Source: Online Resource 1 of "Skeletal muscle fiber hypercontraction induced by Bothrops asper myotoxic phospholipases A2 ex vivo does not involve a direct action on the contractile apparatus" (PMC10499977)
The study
The authors test how two myotoxins from Bothrops asper venom, Mt-I (an enzymatically active phospholipase A2) and Mt-II (a phospholipase A2-like protein without enzymatic activity), act on muscle. They use membrane-free (skinned) rabbit muscle fibers and intact cultured myotubes.

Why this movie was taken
It belongs to the myotube experiments. Mouse C2C12 myoblasts were differentiated for 6 days on laminin-coated coverslips, then placed on an inverted microscope with its surface set at 37°C. Pre-warmed medium with Mt-II was added gently to a final 40 µg/mL. This is the early clip of a pair, at about 1 min of Mt-II; the other clip is at 17 min. Single bright-field view in grey, with no fluorescent marker. The printed bar is 200 pixels; its length in µm is not given. Frame interval and clip duration in real time are not stated. Many frames are repeats, and the last is mostly black with a text label ("40 µg mL Mt II. min. 1.").

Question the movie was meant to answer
What do the myotubes look like about 1 min after Mt-II is added, and does anything change during the clip?

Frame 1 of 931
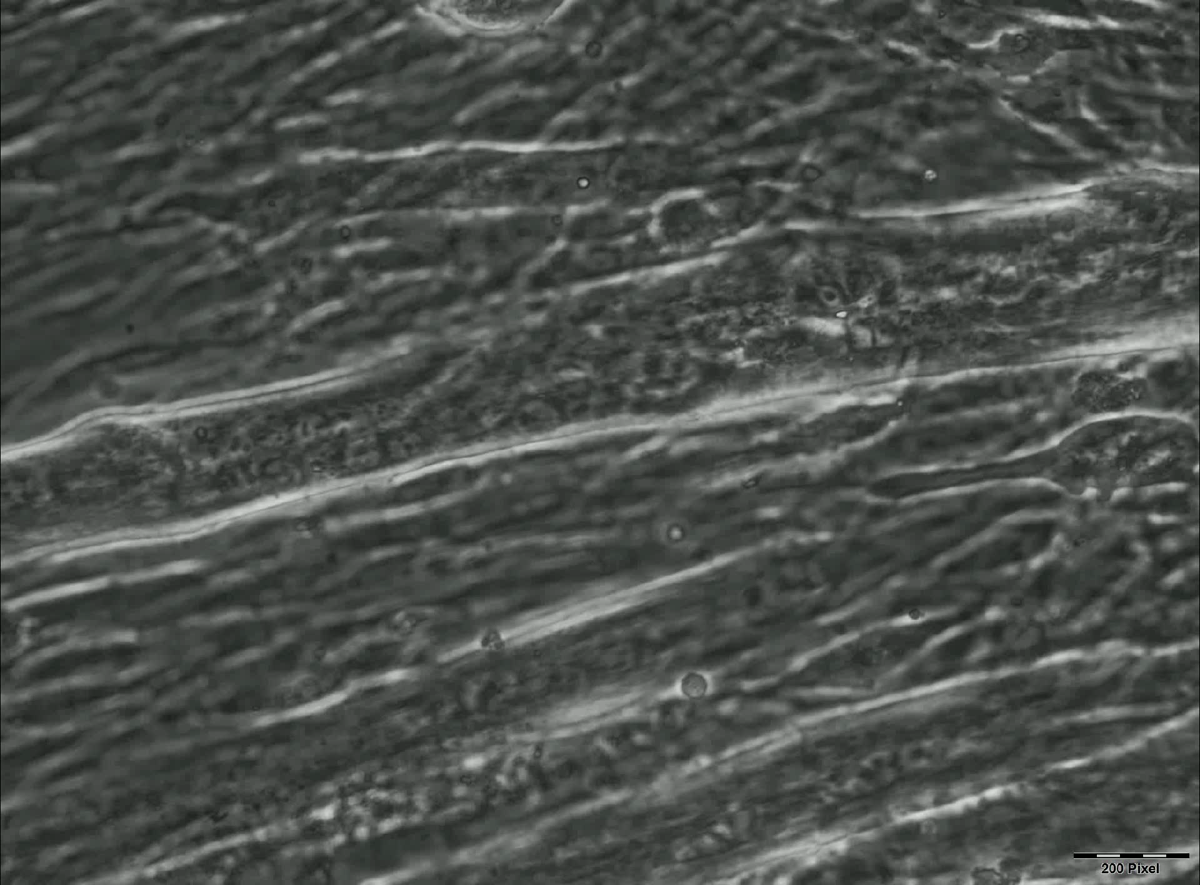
These are C2C12 myotubes, long multinucleated cells made when mouse myoblasts align and fuse, here after 6 days of differentiation on laminin. Each myotube depends on its sarcolemma: pumps keep cytosolic Ca2+ very low, and Ca2+ released from the sarcoplasmic reticulum lets actin and myosin shorten the cell, whose attachments to laminin resist that pull. Mt-II is a phospholipase A2-like protein that cannot hydrolyse lipid. In other work, proteins of this family insert into and destabilise the sarcolemma, letting Ca2+ in and ions and ATP out, which can end in hypercontraction and death. The experiment asks how soon intact myotubes respond.

About 1 min into exposure, the myotubes still look extended and attached. The broad one crossing the field keeps continuous, smooth borders, sharply outlined by refraction, and its granular cytoplasm, probably organelles and nuclei, fills it from edge to edge. Narrower neighbours, probably thin myotubes and unfused myoblasts, run roughly parallel to it. I see no obvious blebbing, retraction or dense contraction clots. The few rounded bodies may be detached or dying cells, common in such cultures, so they cannot be credited to the toxin. Gross shape is therefore preserved, but a single unlabelled frame cannot exclude early membrane leakage or a Ca2+ rise, nor show whether the cells are moving.

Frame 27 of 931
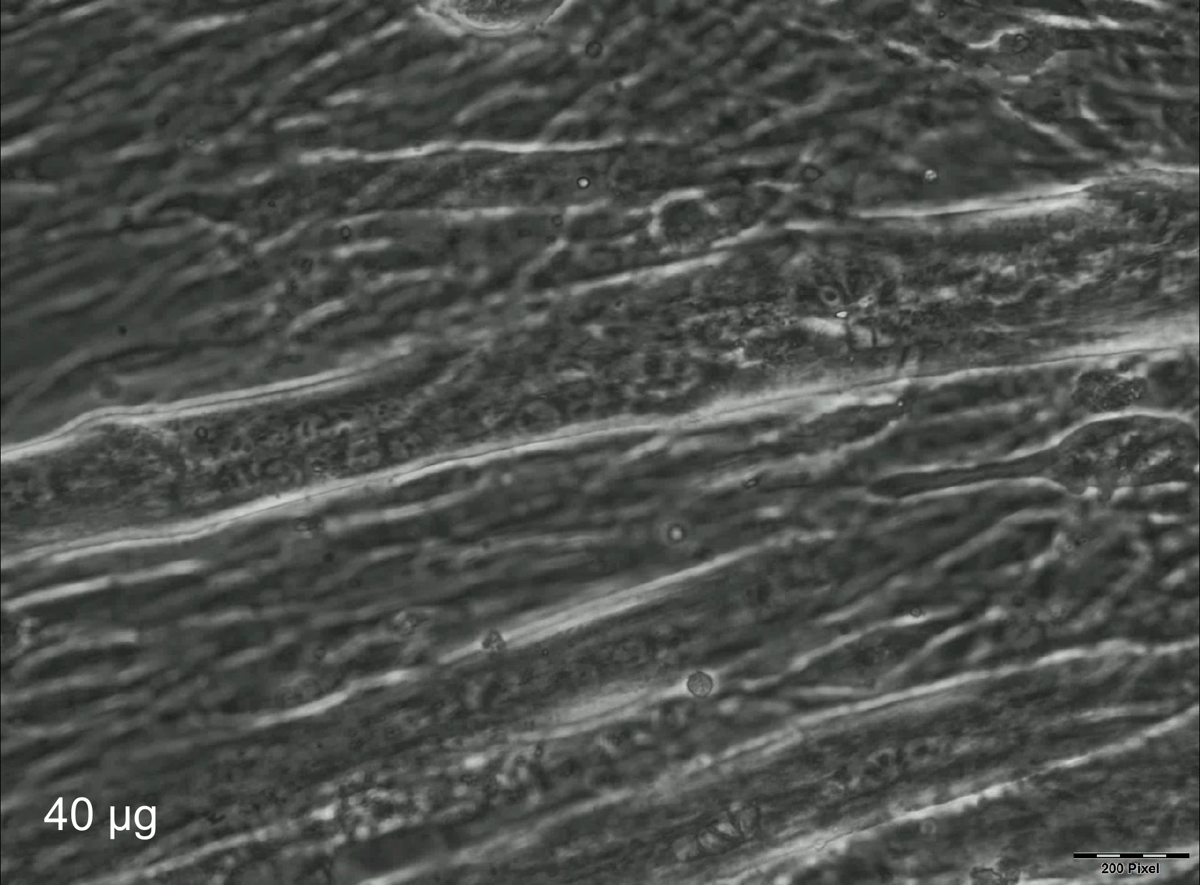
The myotubes hold their shape and length through this interval, so there is no sign yet of the hypercontraction that a large, uncontrolled Ca2+ entry would be expected to drive. The broad myotube keeps the same smooth borders and width, its neighbours stay in register with it, and no blebs or contraction clots appear. Nor do I see twitching, so the contractile apparatus is probably at rest and the laminin attachments are holding.

A tiny dark speck near the broad myotube slides a short way while the cells beneath stay put, so at least some of this material is loose in the medium and carried by fluid motion. The rounded body over the lower myotubes shows no clear movement of its own. Granules in the lower myotubes gain contrast, but only there and without a general change in sharpness, which points to the way the video is encoded rather than to the cells. Because the real time elapsed is unknown and may be very short, this stillness does not rule out Mt-II already binding the sarcolemma or causing a small leak.

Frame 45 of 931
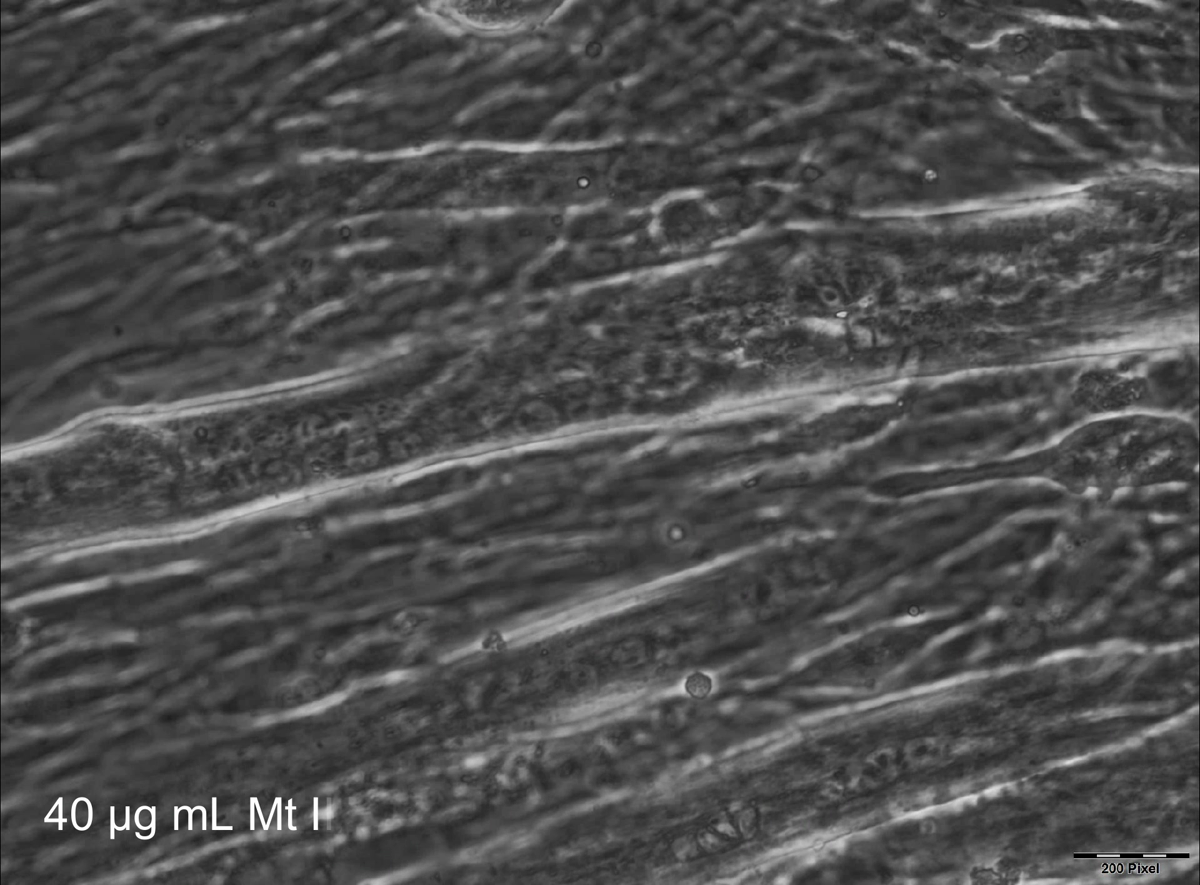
The myotubes did not visibly change. They keep the same length, alignment and attachment, so there is still no sign of sustained contraction or of the laminin contacts giving way. The broad myotube also keeps its width, and the granules inside it stay in place relative to its borders. That argues against obvious swelling, which would be expected if a large membrane leak let in Na+ and water faster than the cell could compensate. A small leak, or Mt-II already bound to the sarcolemma, would not necessarily show in bright field.

The dark speck near the broad myotube goes on sliding a little in the same direction while the cells beneath stay still, again consistent with loose material carried by the medium. The label reading "Mt I" is only partly typed on the way to "Mt II", so it does not mean that the enzymatically active toxin was used.

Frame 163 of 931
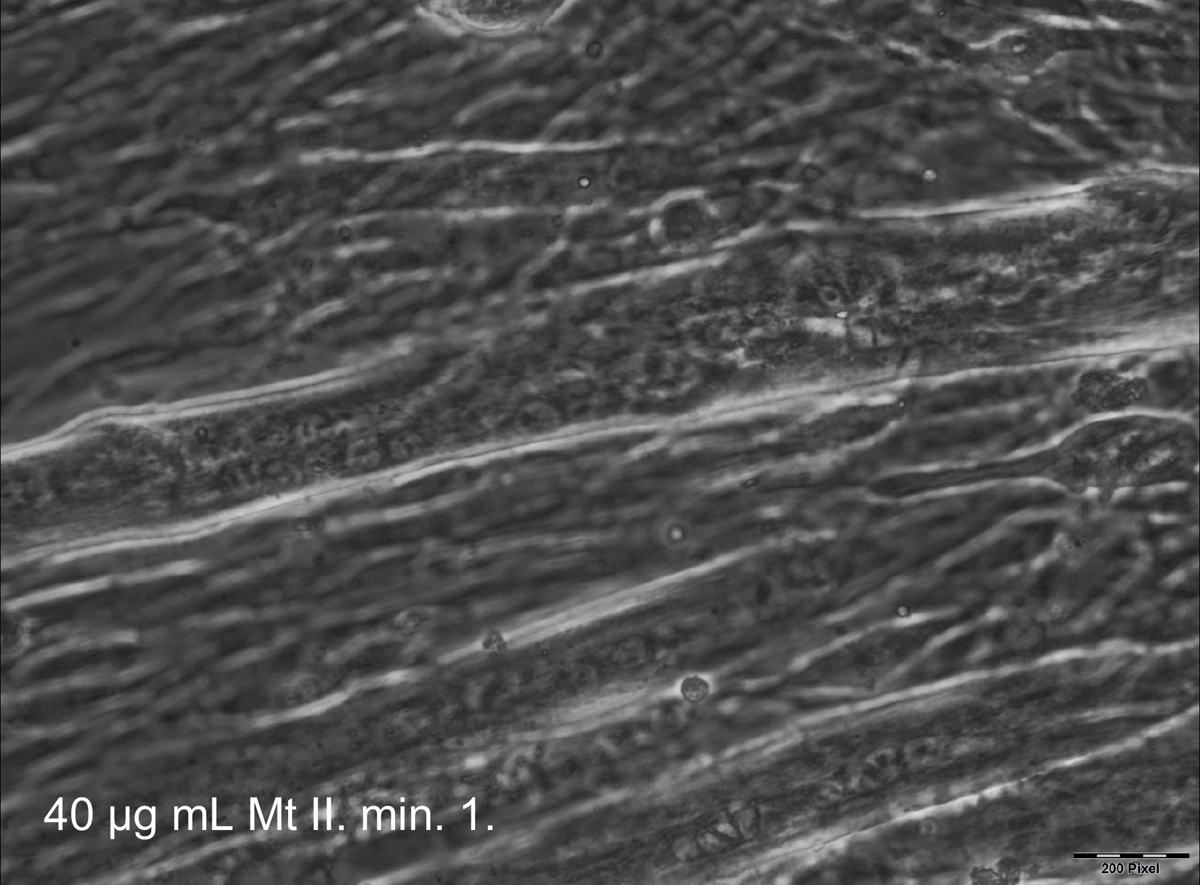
The myotubes remain extended, attached and still, so this longer stretch adds to the evidence that Mt-II has not yet triggered visible contracture. The broad myotube keeps its borders and width, its granular contents hold their pattern, and the slender process of the cell beside it neither shortens nor rounds up. If Ca2+ is already leaking in, it is probably too little, too local or too well buffered and pumped away to drive the myofilaments into visible shortening; it is equally possible that no leak has begun.

A dark speck above the broad myotube travels steadily in one direction, and a particle over the lower myotubes shifts the same way over a shorter distance. Slow flow, perhaps left from adding the medium, fits this one-way drift. The rounded body moves much less, so it may be resting on or loosely stuck to the cells. The completed label confirms Mt-II at minute 1.

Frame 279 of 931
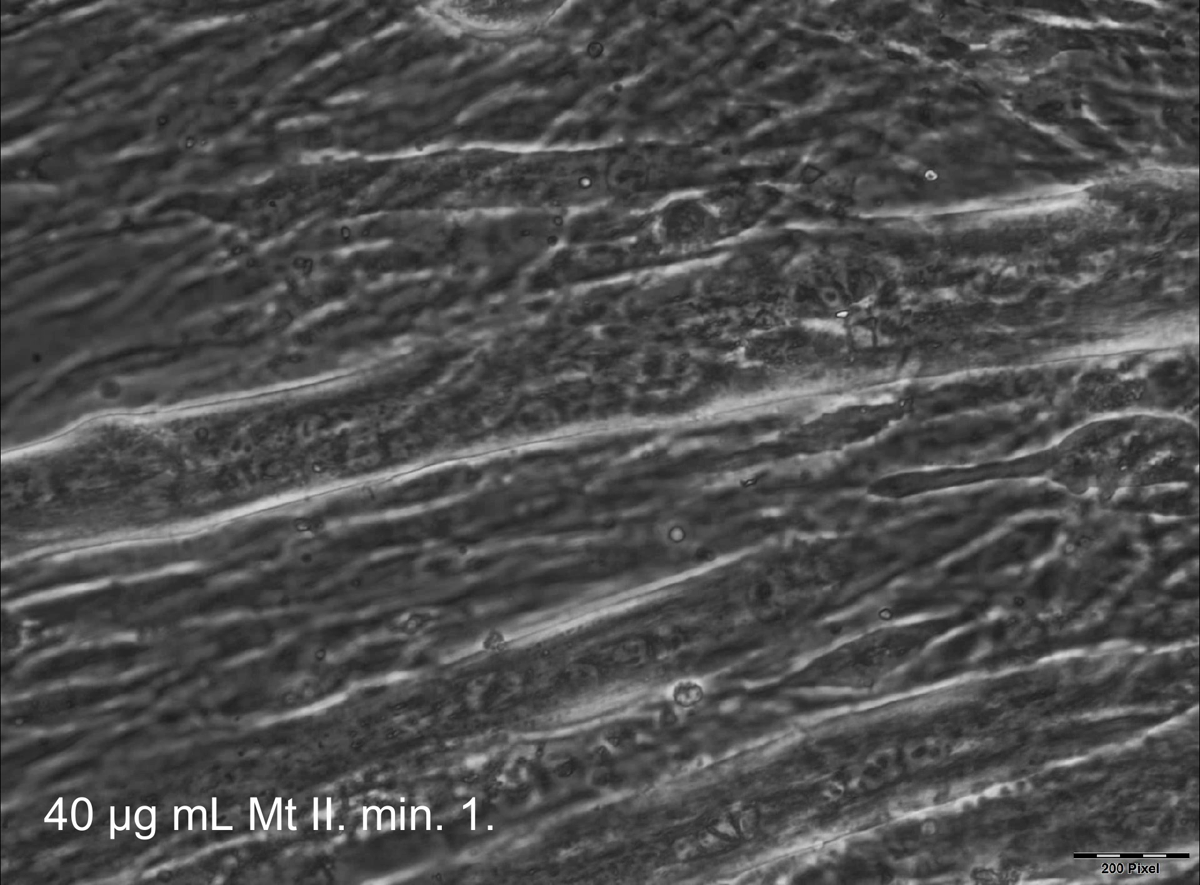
The myotubes still show no contracture or detachment: the broad one keeps its course and width, and the slender process beneath it keeps its tip in the same place. Its granules also hold their pattern, so I see no flow or clumping of cytoplasm that would point to local contraction or collapse.

Cell outlines narrow and organelle-like granules stand out late in this interval, across the whole field at once. That is better explained by a focus shift than by toxin-induced granulation. Fine beads become distinct along the edge of the lowest myotube, but that edge was already faintly scalloped at the same places while the image was softer. They were therefore brought into focus rather than newly formed, and could be standing surface texture, debris or blebs present earlier.

The small particle over the lower myotubes and the dark speck above the broad one keep drifting the same way, while the rounded body creeps only slightly, still consistent with slow flow past firmly anchored cells. An early leak too small to alter shape remains possible.

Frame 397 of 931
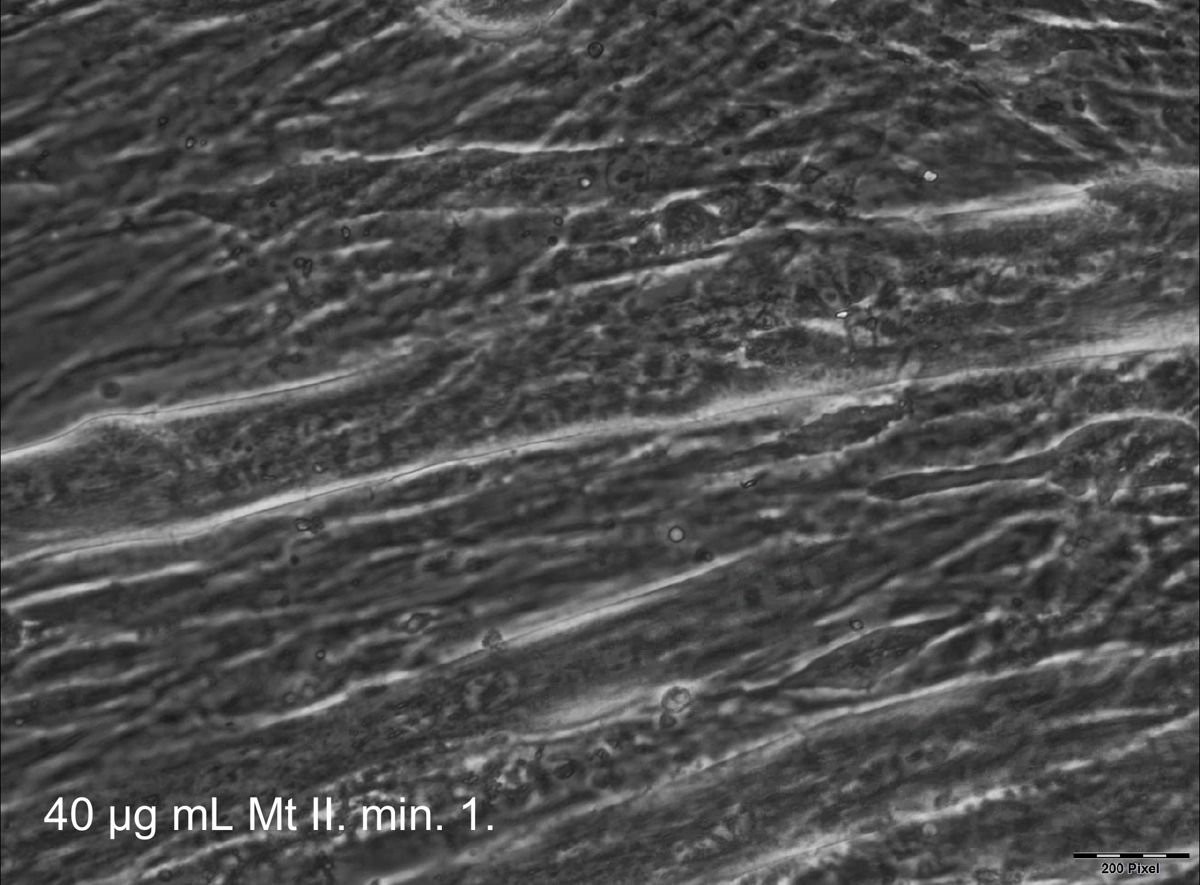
The myotubes remain relaxed in outline and firmly anchored, so the clip still gives no sign that Mt-II has let in enough Ca2+ to drive contracture. The broad myotube keeps its course and width, and the slender process below it neither retracts nor rounds up.

Round, probably nuclear profiles with dark, nucleolus-like spots inside the lower myotubes fade, return and fade again without moving. Strongly contrasted cell borders stay equally sharp meanwhile, and the fading recurs at a regular interval, so it comes from video compression rather than from the nuclei. Nuclear condensation or loss of cytoplasm would not come and go in this way. Fine detail along the beaded edge is softened in the same low-contrast phase, so it says nothing about blebs.

The particle over the lower myotubes continues its slow, one-way drift, and the rounded body creeps the same way towards a small dark structure that stays fixed on the myotube beneath. That structure belongs to the cell layer and is not budding from the body. The body now shows internal detail, which appeared as the whole field sharpened, so it is no evidence of a cell changing under the toxin.

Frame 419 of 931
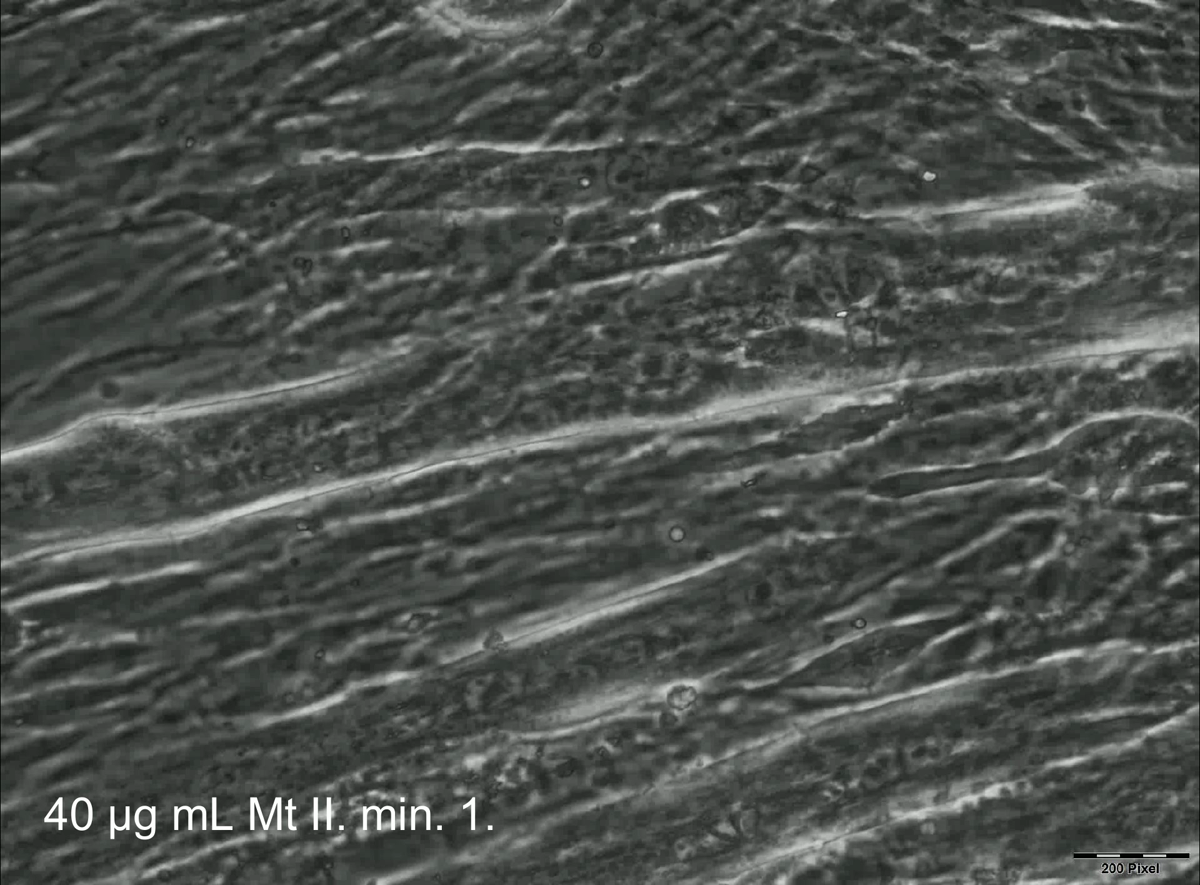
The myotubes still hold their resting length and attachments, so Mt-II has not produced visible contracture or swelling by this point. The broad myotube keeps its borders and width, and the slender process below it keeps its tip in place.

In the lowest myotubes, the round, probably nuclear profiles with nucleolus-like spots reappear together, at the same positions and spacing. The nuclei were there throughout, and their fading was a loss of faint contrast in the compressed video. Their size and internal spots show no obvious condensation, and nuclei that keep their spacing argue against local shortening of the cell around them. Fine cytoplasmic granules look smoother across the whole field, but a simultaneous change in image tone and compression explains that better than organelle loss.

The rounded body and the small particle make no clear further progress in this short step. Mt-II binding or a small Ca2+ leak could still be present unseen.

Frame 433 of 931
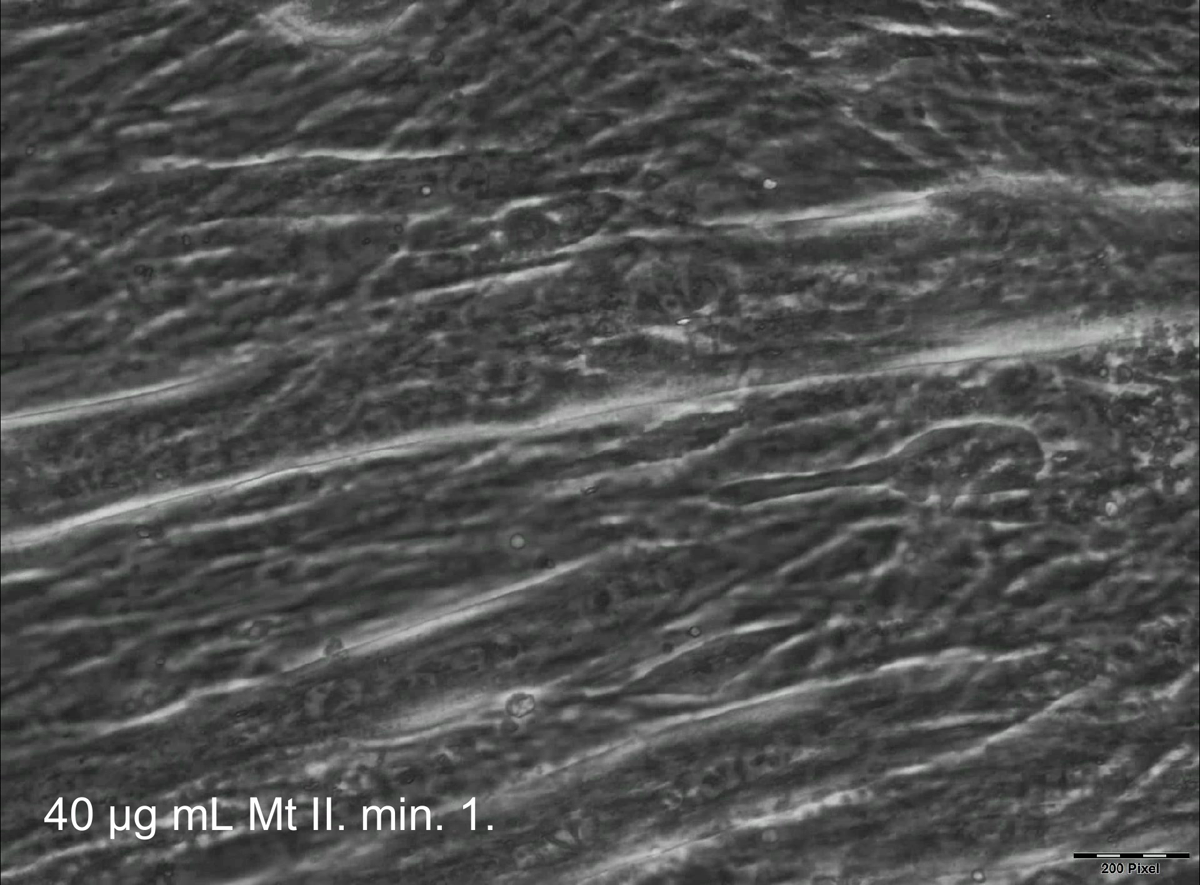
The myotubes kept their resting length and attachments. Every structure shifted by nearly the same distance in the same direction, including the broad myotube, the tip of the slender process and the loose bodies, so the stage was moved. Contraction would instead have changed the spacing between cells or nuclei. The rounded body keeps its place over the lower myotubes, and the probable nuclei beneath stay in pattern. The smearing midway was motion blur.

The move brings new cells into view. The slender process now proves to belong to a club-shaped cell whose wider end closes in a smooth, rounded border, perhaps a myotube tip or an unfused cell. Beside it, below the broad myotube, lies a patch crowded with small beads and granules. They could be blebs or vesicles from a damaged cell, debris from one that died earlier, or a granular cell surface. Without an earlier view of this patch, it cannot be credited to Mt-II, but it is worth following.

